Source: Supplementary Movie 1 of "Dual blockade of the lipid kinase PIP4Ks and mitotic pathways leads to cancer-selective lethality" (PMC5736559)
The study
The authors test a small molecule, a131, found in a compound screen, on matched human BJ foreskin fibroblasts: "normal" cells immortalised with hTert only, and "transformed" cells that also carry small t, shRNAs against p53 and p16, and H-RasV12-ER (an activated Ras). They ask how the compound affects cell growth and division in each.

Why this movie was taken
It is the vehicle control (DMSO, no compound) for transformed BJ cells, one of four films (normal or transformed, DMSO or a131) used to follow mitosis live. Single panel, fluorescence in green. The movie's description does not name the marker; elsewhere the paper uses BJ cells stably expressing GFP-histone H2B, which labels chromatin, so green is probably that. Live imaging at 37 °C. The printed clock (apparently h:min:s) runs from 2:02:12 to 9:17:14 over 30 frames, about 15 min apart; what time zero refers to is not stated. Scale bar 10 µm.

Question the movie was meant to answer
How do transformed BJ cells go through mitosis without the compound, in chromosome arrangement, timing and outcome?

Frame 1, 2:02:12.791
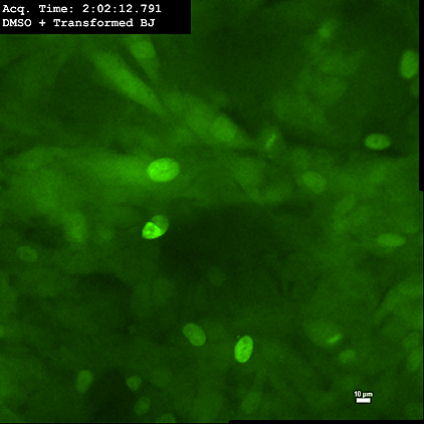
These are transformed human BJ fibroblasts, in which activated H-Ras drives proliferation while small t and loss of p53 and p16 remove brakes on the cell cycle. The label is probably GFP-histone H2B, which sits in nucleosomes and so reports how chromatin is packed and moved. In a normal mitosis, chromosomes condense, spindle microtubules capture their kinetochores and gather them at the cell's equator, and the spindle checkpoint delays separation until all are attached. Sister chromatids then part and two daughter nuclei re-form. This vehicle control asks how reliably, and how fast, Ras-transformed cells do this without a131.

The culture is asynchronous and mostly in interphase, with smooth oval nuclei about 15–20 µm long and diffuse chromatin. Brightness differs widely between nuclei, probably reflecting unequal reporter expression, and the haze along some spindle-shaped cell bodies may be unincorporated reporter or autofluorescence. Two cells already hold their chromatin as a short, compact bar, as expected of a metaphase plate seen edge-on, so alignment appears achievable here; when they entered mitosis is unknown. Near the centre, a small nucleus with a sharply divided bright and dim part could be two overlapping nuclei or abnormally condensed, perhaps dying, chromatin; later frames may decide.

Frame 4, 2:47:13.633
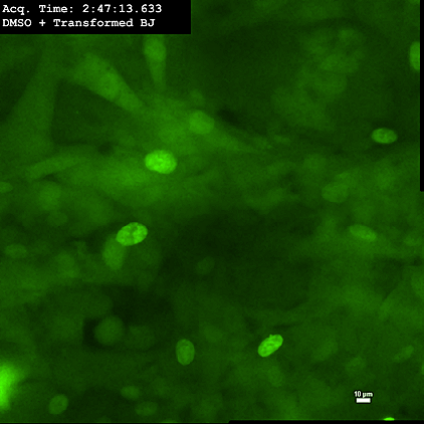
The two aligned cells have probably left metaphase. In one, the plate is down to a single short body by 2:17, and by 2:32 two compact chromatin bodies lie about 10 µm apart, one on each side of the old plate line. That is what late anaphase or telophase would leave, and it fits checkpoint satisfaction, when the APC/C triggers cyclin B destruction and separase cleaves cohesin. By 2:47 the pair has faded, so I call this division probable rather than proven. In the other cell the sharp bar widens by 2:17 into a dimmer, smooth oval about 13 by 7 µm, which persists as a nucleus-like body. A second oval lying parallel to it, about 17 µm away, was already there at 2:02, so the bar may have been one daughter of a late anaphase or a plate whose separation fell between frames; its outcome stays open.

The sharply divided nucleus becomes a single smooth oval with textured interphase chromatin by 2:32. This argues against my earlier suggestion of dying chromatin; it was probably folded, its bright part being doubled layers, and reopened as the cell moved. The dimmer nucleus now touching it belongs to a neighbour that migrated in.

Another bright interphase nucleus carries a small chromatin speck or bleb at its margin, possibly a micronucleus from an earlier segregation error. The other bright nuclei stay in interphase while their cells migrate.

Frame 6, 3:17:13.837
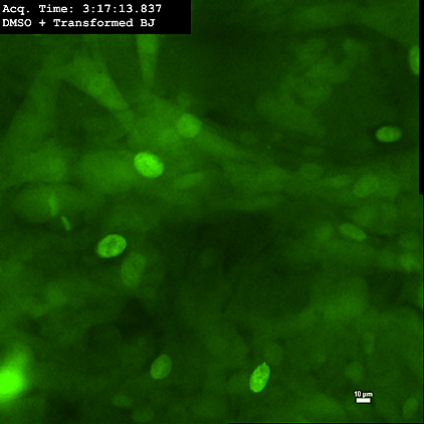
Two neighbouring cells are probably bringing their chromosomes to the metaphase plate. Where only faint round bodies lay at 2:47, the first cell shows a narrow chromatin bar by 3:02 and still holds it at 3:17, as if waiting for the spindle checkpoint to clear. In the second, a small ring about 8 µm across at 3:02 is replaced by a bar at 3:17. In other human cells, early prometaphase chromosomes often form a ring around the young spindle before kinetochores attach end-on and congress; a plate tilting from face-on to edge-on would look similar. The bars lie nearly end to end, and only one was a bar at 3:02, so they are unlikely to be anaphase sisters.

The other bright nuclei stay in interphase. The chromatin speck turns with its nucleus, favouring an attached bleb or micronucleus over a passing fragment. The dim neighbour moves away from the formerly folded nucleus, confirming two separate cells.

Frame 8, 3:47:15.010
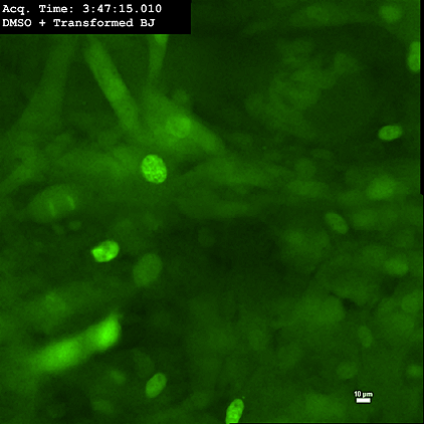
Both aligned cells have now separated their sister chromatids, the clearest sign so far that these Ras-transformed cells satisfy the spindle checkpoint and divide their chromatin in two without a131. The cell with the later bar splits first: by 3:32 it has two small chromatin masses, which by 3:47 are fainter and rounder, as expected when daughter nuclei decondense in telophase. Its neighbour keeps its plate through 3:32, then shows two parallel bars about 15 µm apart inside one cell outline at 3:47, a typical anaphase as spindle forces pull sisters apart. Its plate therefore lasted at least 30 minutes. I see no chromatin bridge or lagging mass, though small ones could be missed, and no furrow yet.

The formerly folded nucleus regains a bright wedge, supporting refolding. The chromatin speck now sits apart from its nucleus, favouring a micronucleus over a bleb. Another bright nucleus looks more granular, possibly early condensation.

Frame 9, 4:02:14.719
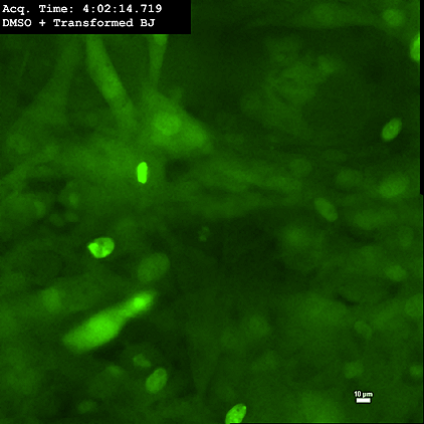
The granular nucleus has entered mitosis: in no more than 15 minutes its textured 17–21 µm oval has become one dense chromatin bar, about 8 by 17 µm. This supports the earlier suggestion of condensation, making the granular stage probably prophase. Underneath, cyclin B–Cdk1 would drive condensin-mediated compaction and nuclear envelope breakdown, then spindle microtubules gather the chromosomes at the equator. Brightness rises because the same histone is packed into less volume. No stray chromosomes are visible, though saturation could hide small ones; pyknosis could look similar, so the next frames must show whether sisters part.

The anaphase cell has moved its two chromatin sets from about 15 to 27 µm apart, now faint and rounder, consistent with spindle elongation, telophase decondensation and probably cytokinesis; the dark gap between them fits separation but is not a resolved furrow. Its neighbour's two small daughter nuclei persist as a pair. The formerly folded nucleus keeps its wedge, and the brightest spindle-shaped cell migrates about 25 µm.

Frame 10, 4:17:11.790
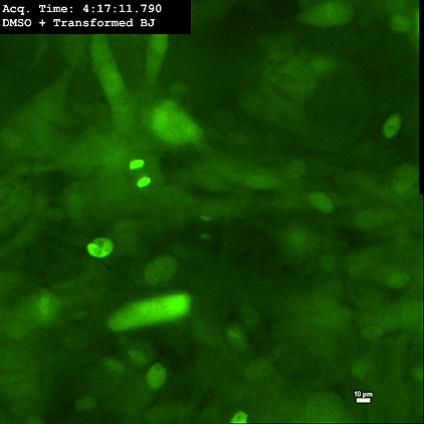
The newly condensed cell has now separated its sister chromatids: its single dense bar is replaced by two compact masses of equal size and near-equal label, about 15 µm apart with a dark gap between them. This rules out pyknosis. The cell went from granular probable prophase to anaphase in about 30 minutes, so its spindle checkpoint was probably satisfied promptly, allowing separase to cleave cohesin. The sisters part only about 25° away from what was the plate's long axis, so the spindle probably rotated by roughly 65° before or during anaphase, perhaps pulled by cortical dynein; tilt out of the image plane could contribute. In Ras-V12 epithelial cells, spindles are known to move more than in controls and to tilt often (PMC7614879). No bridge or lagging mass is visible.

A much dimmer cell nearby probably does the same: its small, lumpy chromatin cluster gives way to two thin parallel bars, about 14 µm apart.

Two other cells appear to be in mitosis. In a rounded cell at the left, a diffuse nucleus at 4:02 has become a bright, uneven chromatin mass, as in prometaphase or an early plate. In a small rounded cell below the centre, a short chromatin bar about 11 by 6 µm lies across the cell, a probable metaphase plate. The folded nucleus keeps its notch and stays in interphase.

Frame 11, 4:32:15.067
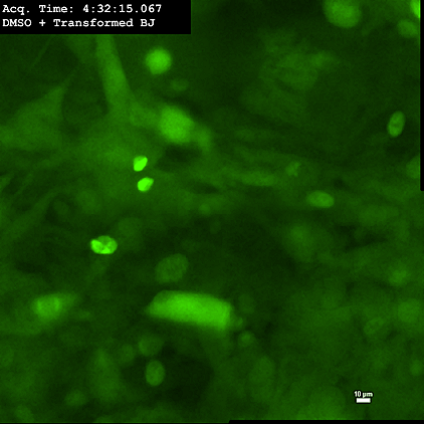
The left-hand mitotic cell has separated its chromosomes. Its bright, uneven mass at 4:17 is now two parallel chromatin bars about 13 µm apart within one cell outline, a typical anaphase, so it passed from condensed chromatin to separated sisters in about 15 minutes. Farther right, another cell is just entering mitosis: the round interphase nucleus present until 4:17 has become a small, irregular chromatin cluster in the middle of the cell, as expected in prometaphase once the nuclear envelope is gone.

The newly divided cell is moving from anaphase into telophase. Its two chromatin masses, thin bars at 4:17, are now plumper and lobed, about 13 by 9 µm, and lie only slightly farther apart (about 15 to 16 µm). Widening fits early decondensation as Cdk1 substrates are dephosphorylated and nuclear envelopes re-form, but tilt could contribute. The masses remain similar in size, with no visible bridge.

The dim anaphase cell has lost its sharp bars; a rounded body near one former position may be a re-forming daughter nucleus. The small cell with the plate below the centre now gives only faint round bodies, partly hidden by the brightest cell, so its division is unproven. The folded nucleus gains extra creases without condensing. Near the top, a cell that looked elongated is now compact and round, about 20 µm across; without resolved chromosomes, this could be mitotic rounding or simple retraction.

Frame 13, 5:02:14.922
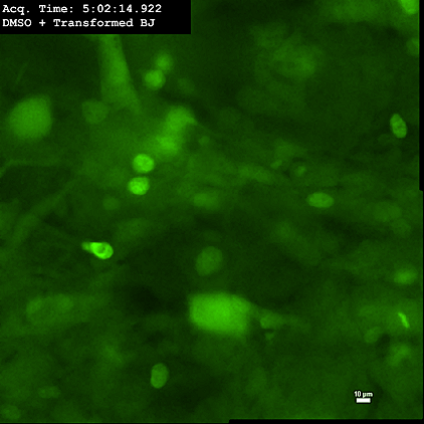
Three cells advance through mitosis here. The cell that showed an irregular cluster at 4:32 gathers its chromosomes into a compact ring-like mass about 10 µm across at 4:47, perhaps chromosomes around the spindle or a plate seen partly face-on. By 5:02 it has two separate masses about 19 µm apart with a dark gap between them, late anaphase or early telophase. It went from an intact nucleus to separated sisters in about 45 minutes. Farther right, a second cell turns an irregular cluster at 4:47 (probable prometaphase) into a thin plate about 12 µm long by 5:02, so congression took roughly 15 minutes or less. The left-hand anaphase cell moves its two chromatin sets from about 13 to 23 µm apart; they are now dim and blurred, as spindle elongation and decondensation would give.

The earlier divided cell is completing mitotic exit. Its two compact masses have become similar, textured nuclei about 14–15 µm across, dimming as the histone spreads through a larger volume. They nearly touched at 4:47 but are distinct again by 5:02, so no bridge is evident. Cdk1 loss and nuclear import through re-formed envelopes probably drive this.

The rounded cell near the top is now two round bodies, favouring mitotic rounding and cytokinesis over simple retraction, though chromosomes are unresolved. A spread cell at far left has rounded up to about 30 µm, possibly entering mitosis. The folded nucleus is now a bright ring with a tail, suggesting mechanical squeezing; early death remains possible.

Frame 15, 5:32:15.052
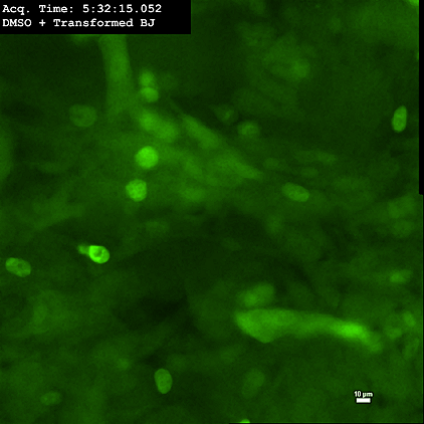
The cell that had just aligned its chromosomes has divided its chromatin on schedule. Its plate at 5:02 becomes two thin parallel bars about 20 µm apart by 5:17, with no visible bridge or lagging mass, and by 5:32 two fainter, rounder bodies about 14 µm apart suggest telophase decondensation. From irregular cluster to anaphase took about 30 minutes, so the checkpoint probably cleared promptly. Here the sisters separate roughly perpendicular to the plate, without the rotation inferred earlier. The other cell that split at 5:02 has two small, smooth, rounded daughter nuclei about 22 µm apart by 5:17, so it too is leaving mitosis.

The earlier daughter nuclei keep their size, about 15 µm, and move from 18 to 27 µm apart, probably as the daughter cells respread and migrate; both remain single and equal in size.

The rounded far-left cell becomes angular and moves away with no chromosomes seen, so my suggestion of mitotic entry now looks unlikely. The brightest cell extends from a compact body to about 100 µm, probably by protrusion and cytoplasmic flow. The ring-shaped nucleus persists without fragmenting, which favours squeezing but does not exclude death.

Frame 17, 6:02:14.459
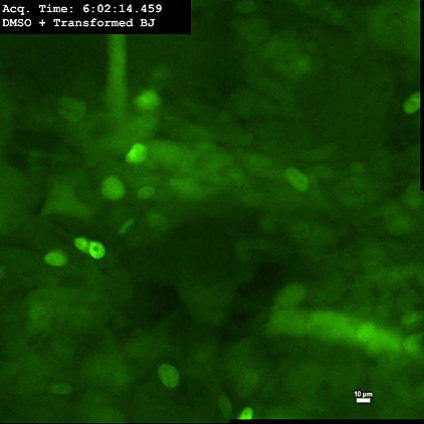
Another transformed cell has probably aligned its chromosomes: a slender chromatin bar, about 13 by 3 µm, appears near the ring-shaped nucleus at 6:02. Its narrowness fits a metaphase plate seen edge-on, with paired kinetochores held under opposing microtubule pull. Nothing distinct lay there at 5:47, so rapid congression or movement into focus could explain it; whether it divides remains to be seen.

The established daughter nuclei separate further, from about 27 to 33 µm, as their cells migrate. The lower one dims and stays round, while the upper narrows and brightens, probably folding, tilting or overlapping another nucleus rather than recondensing so soon after division.

The ring nucleus now has a distinct rounded lobe where its tail was. Ring and lobe together still carry the same total chromatin label, within about 5%, as the single oval nucleus did at 4:17. The lobe is therefore probably part of that nucleus, its chromatin redistributed through a fold or constriction, rather than a second nucleus lying underneath; nothing fragments.

The paired bodies near the top now appear as one, probably by overlap, which weakens my earlier inference of cytokinesis. The brightest cell retracts its rear.

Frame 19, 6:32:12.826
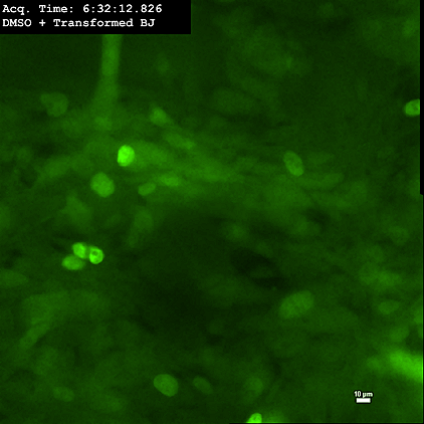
The transformed cell beside the ring-shaped nucleus has divided its chromatin. Its thin bar is replaced by two small bars about 21 µm apart at 6:17, one on each side of the old plate position. This confirms a metaphase plate, and the sisters parted roughly perpendicular to it, as expected when kinetochore fibres shorten and the spindle elongates. The plate was seen only at 6:02, so alignment and anaphase together took about 30 minutes or less, suggesting prompt checkpoint release. By 6:32 only vague bodies remain, consistent with telophase decondensation or defocus; nuclear re-formation and cytokinesis are unproven.

The upper established daughter nucleus becomes a smoother single oval, supporting folding or overlap rather than recondensation. The ring nucleus and its lobe have sharper outlines, which could suggest two touching nuclei, but their combined label at 6:17 is unchanged from the single oval seen at 4:17, so one deeply folded nucleus remains more likely. A third, dimmer nucleus that migrated in from the left now lies against them and is a separate neighbour. Nothing fragments.

The rounded cell near the top becomes angular and tapered, probably respreading, so its division remains doubtful. The brightest cell withdraws its rear roughly 75 µm, leaving behind a large interphase nucleus that belongs to another cell.

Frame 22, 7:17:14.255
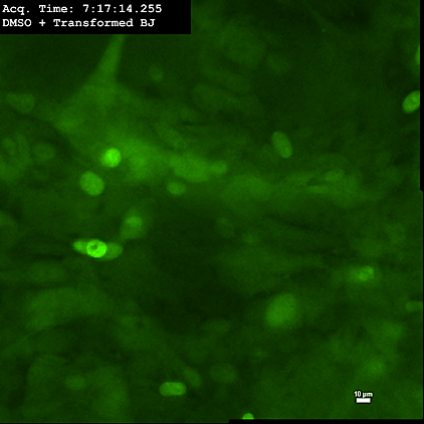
No transformed cell clearly aligns or separates chromosomes in this interval, but two may be entering mitosis. One, below the established daughter nuclei, goes from a dim, elongated body to a compact, rounded cell with a denser core about 12 µm across by 7:17. Another, toward the right, brightens gradually from 6:47 and holds a compact, uneven mass by 7:17. Cortical tension and chromatin compaction downstream of cyclin B–Cdk1 could explain both, but focus or overlap could too, and I resolve no chromosomes.

The dim neighbour's nucleus slides beneath the ring-shaped nucleus: it lies to the left at 6:47, overlaps it at 7:02 and shows on its right side by 7:17, so these are two cells crossing. The ring-shaped nucleus keeps its own left lobe and fills out into a brighter, textured body whose dark spots may be nucleoli, as if its fold were opening. No fragmentation appears, so death is less likely.

The established daughter nuclei stop separating, at about 26–29 µm apart, in interphase. The large interphase nucleus becomes rounder and blurred, probably lifting or tilting. The brightest cell leaves the field.

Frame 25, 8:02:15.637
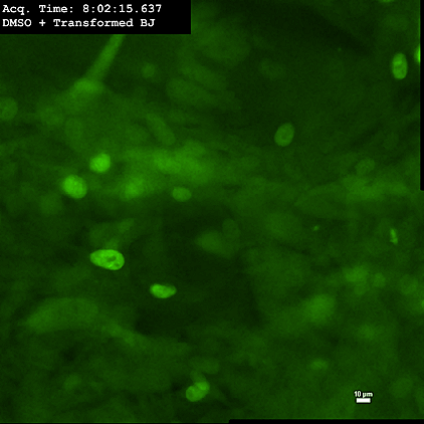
The right-hand cell was indeed in mitosis and has separated its chromosomes. Its uneven mass at 7:17 became two thin parallel bars about 12 µm apart by 7:32, a clear anaphase with no visible bridge. By 7:47 two faint, rounder bodies fit decondensing daughter nuclei, though they may be partly out of focus. Checkpoint clearance and cohesin cleavage again appear prompt. Nearby, a different cell shows a slightly ragged chromatin bar about 12 µm long at 8:02, probably a metaphase plate still finishing alignment. The other suspected mitotic cell gives only vague dim bodies, so its division is unproven.

The ring-shaped nucleus and its left lobe open into one smooth oval about 27 µm long, confirming a single nucleus that had been folded. The neighbour that crossed beneath it migrates about 45 µm away, and its nucleus then narrows and brightens, probably by folding or tilting. The established daughters remain in interphase.

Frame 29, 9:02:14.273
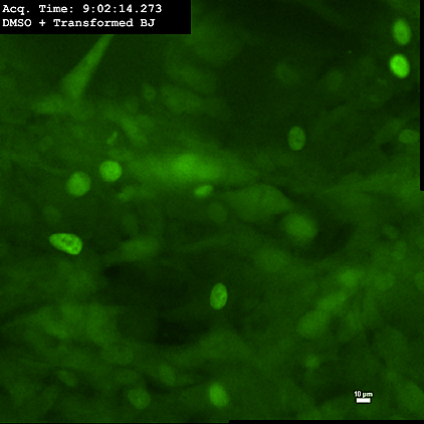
Two more transformed cells complete chromosome segregation within one frame interval of a visible plate, and a third probably does. In the right-hand cell, the ragged bar at 8:02 becomes two bars about 20 µm apart by 8:17, supporting the view that it was finishing alignment. On the left, a faint plate-like cluster at 8:17 gives two parallel bars about 17 µm apart by 8:32. Neither shows a visible bridge, and prompt checkpoint release again seems likely. Both pairs then become small, rounder daughter bodies, consistent with telophase decondensation. Beside the established daughters, a blurred cell holds one bright, compact mass at 8:17 and two bodies about 17 µm apart at 8:32; this is probably a division above the focal plane, with its chromosomes unresolved. Just above the established daughters, another cell's round nucleus becomes a small, bent chromatin bar between 8:47 and 9:02, probably late prometaphase or an incompletely aligned plate.

The formerly ring-shaped nucleus creases into two touching lobes at 8:47, then is one oval again at 9:02. With no condensation, this is reversible folding rather than division, probably from cytoskeletal forces as the cell migrates. The former neighbour's nucleus reopens, confirming it had folded or tilted. The established daughters remain round and in interphase, about 27 µm apart.

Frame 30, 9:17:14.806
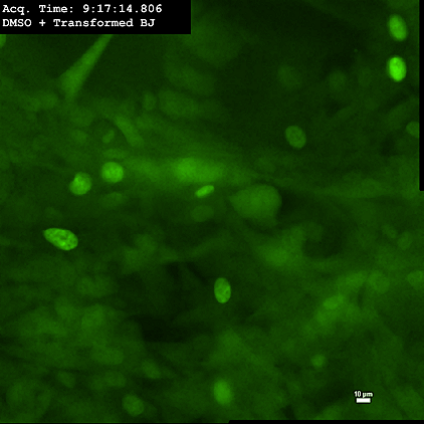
The cell just above the established daughters still holds compact chromatin. Its bent bar from 9:02 is slightly shorter, broader and less sharp at 9:17, but it keeps its place, its orientation and almost all its contrast. No sister has separated from it: the faint round body about 23 µm to its left was already there at 9:02 and traces back to a daughter of the 8:32 anaphase. The cell has therefore been in mitosis for at least one frame interval, with its plate perhaps tilting, and its outcome lies beyond the film. Near the centre, a small oval nucleus that has been narrowing gradually becomes a smooth, bright body about 15 by 7 µm. An interphase nucleus turning on edge fits this slow change best, though a metaphase plate is not excluded. A spread cell beside it has pulled in its tapered end and rounded to about 35 µm; without resolved chromosomes, this may be simple retraction.

The formerly ring-shaped nucleus stays a single textured oval, and the established daughters remain in interphase, about 27 µm apart.

Across the movie, vehicle-treated transformed cells repeatedly align and separate chromosomes, usually within about 15–45 minutes, without visible prolonged arrest. Cytokinesis and small segregation errors remain largely unresolved.

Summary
Transformed BJ fibroblasts, driven by activated Ras and lacking p53 and p16 brakes, keep dividing asynchronously without a131. The label, probably GFP-H2B, reports chromatin packing: most cells stay in interphase and migrate, while a few at a time condense and align their chromosomes and part the sisters. Two cells already hold bars at 2:02; one probably divides by 2:32, and the other's outcome is open. I count eleven clear separations: 3:32, 3:47, two at 4:17, 4:32, 5:02, 5:17, 6:17, 7:32, 8:17 and 8:32. Another at 8:32 is probable but blurred. The best-followed cell looks granular (probable prophase) at 3:47, forms a dense bar at 4:02 and separates its sisters at 4:17. By 5:02 it has two round daughter nuclei, which remain in interphase to 9:17. Known biology explains the order: Cdk1 drives condensation, the spindle checkpoint waits for attachment, then APC/C and separase release the sisters and Cdk1 loss lets nuclei re-form. None of these molecules is imaged here.

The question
The movie answers partly. Arrangement is fairly clear: plates are usually single and compact (3:17, 5:02, 6:02), followed by two chromatin masses of similar size (4:17, 5:17, 8:17, 8:32). Timing is only bracketed: anaphase usually follows within one 15-minute interval of a visible plate, and one cell went from an intact nucleus at 4:17 to separated sisters at 5:02. The longest plate spans 3:02–3:32, so it lasted at least 30 but under 60 minutes. I saw no prolonged arrest, although one cell still holds its bar when the film ends. Outcome is weakest: one pair of daughter nuclei is followed for hours (5:02–9:17), while the others fade. Cytokinesis, small lagging chromosomes and full mitotic duration remain unresolved. The companion films set the contrast: in normal cells with vehicle, three nuclei followed go from intact to separated in about 30–45 minutes, much as here, whereas with a131 one transformed cell keeps condensed, plate-like chromatin from about 2:16 to 5:31 and then splits into three masses. These are single examples, not counts.

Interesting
First, one nucleus repeatedly folds and reopens (2:02–2:32, 5:02, 8:02, 8:47–9:02) without condensing or fragmenting. Its ring and lobe together keep the same total label, within about 5%, as its single oval form, so I am fairly sure it is one nucleus. Its envelope may be soft or squeezed by the cytoskeleton. Confocal stacks with lamin staining, plus lamin A/C or myosin II perturbation in normal and transformed cells, would test this.

Second, the cell dividing at 4:17 parts its sisters within about 25° of its plate's long axis at 4:02, whereas others part across theirs. Its spindle may have rotated late, perhaps through cortical dynein. In Ras-V12 MCF10A epithelial cells, spindles move more and tilt often, linked to broken retraction fibres (PMC7614879), so Ras could contribute here. I am moderately unsure: one cell, a 15-minute gap and an unknown tilt. One-minute 3D imaging of tubulin and H2B in normal and transformed cells, with MEK, dynein or LGN inhibition, would show it.

Third, a chromatin speck travels with an interphase nucleus, touching its edge at 2:32–3:17 and sitting just apart at 3:32–3:47, possibly a micronucleus from an earlier segregation error. Confidence is low to moderate. Lamin B1, centromere and γH2AX staining could identify it, and counts in normal cells would show whether transformation raises its frequency.

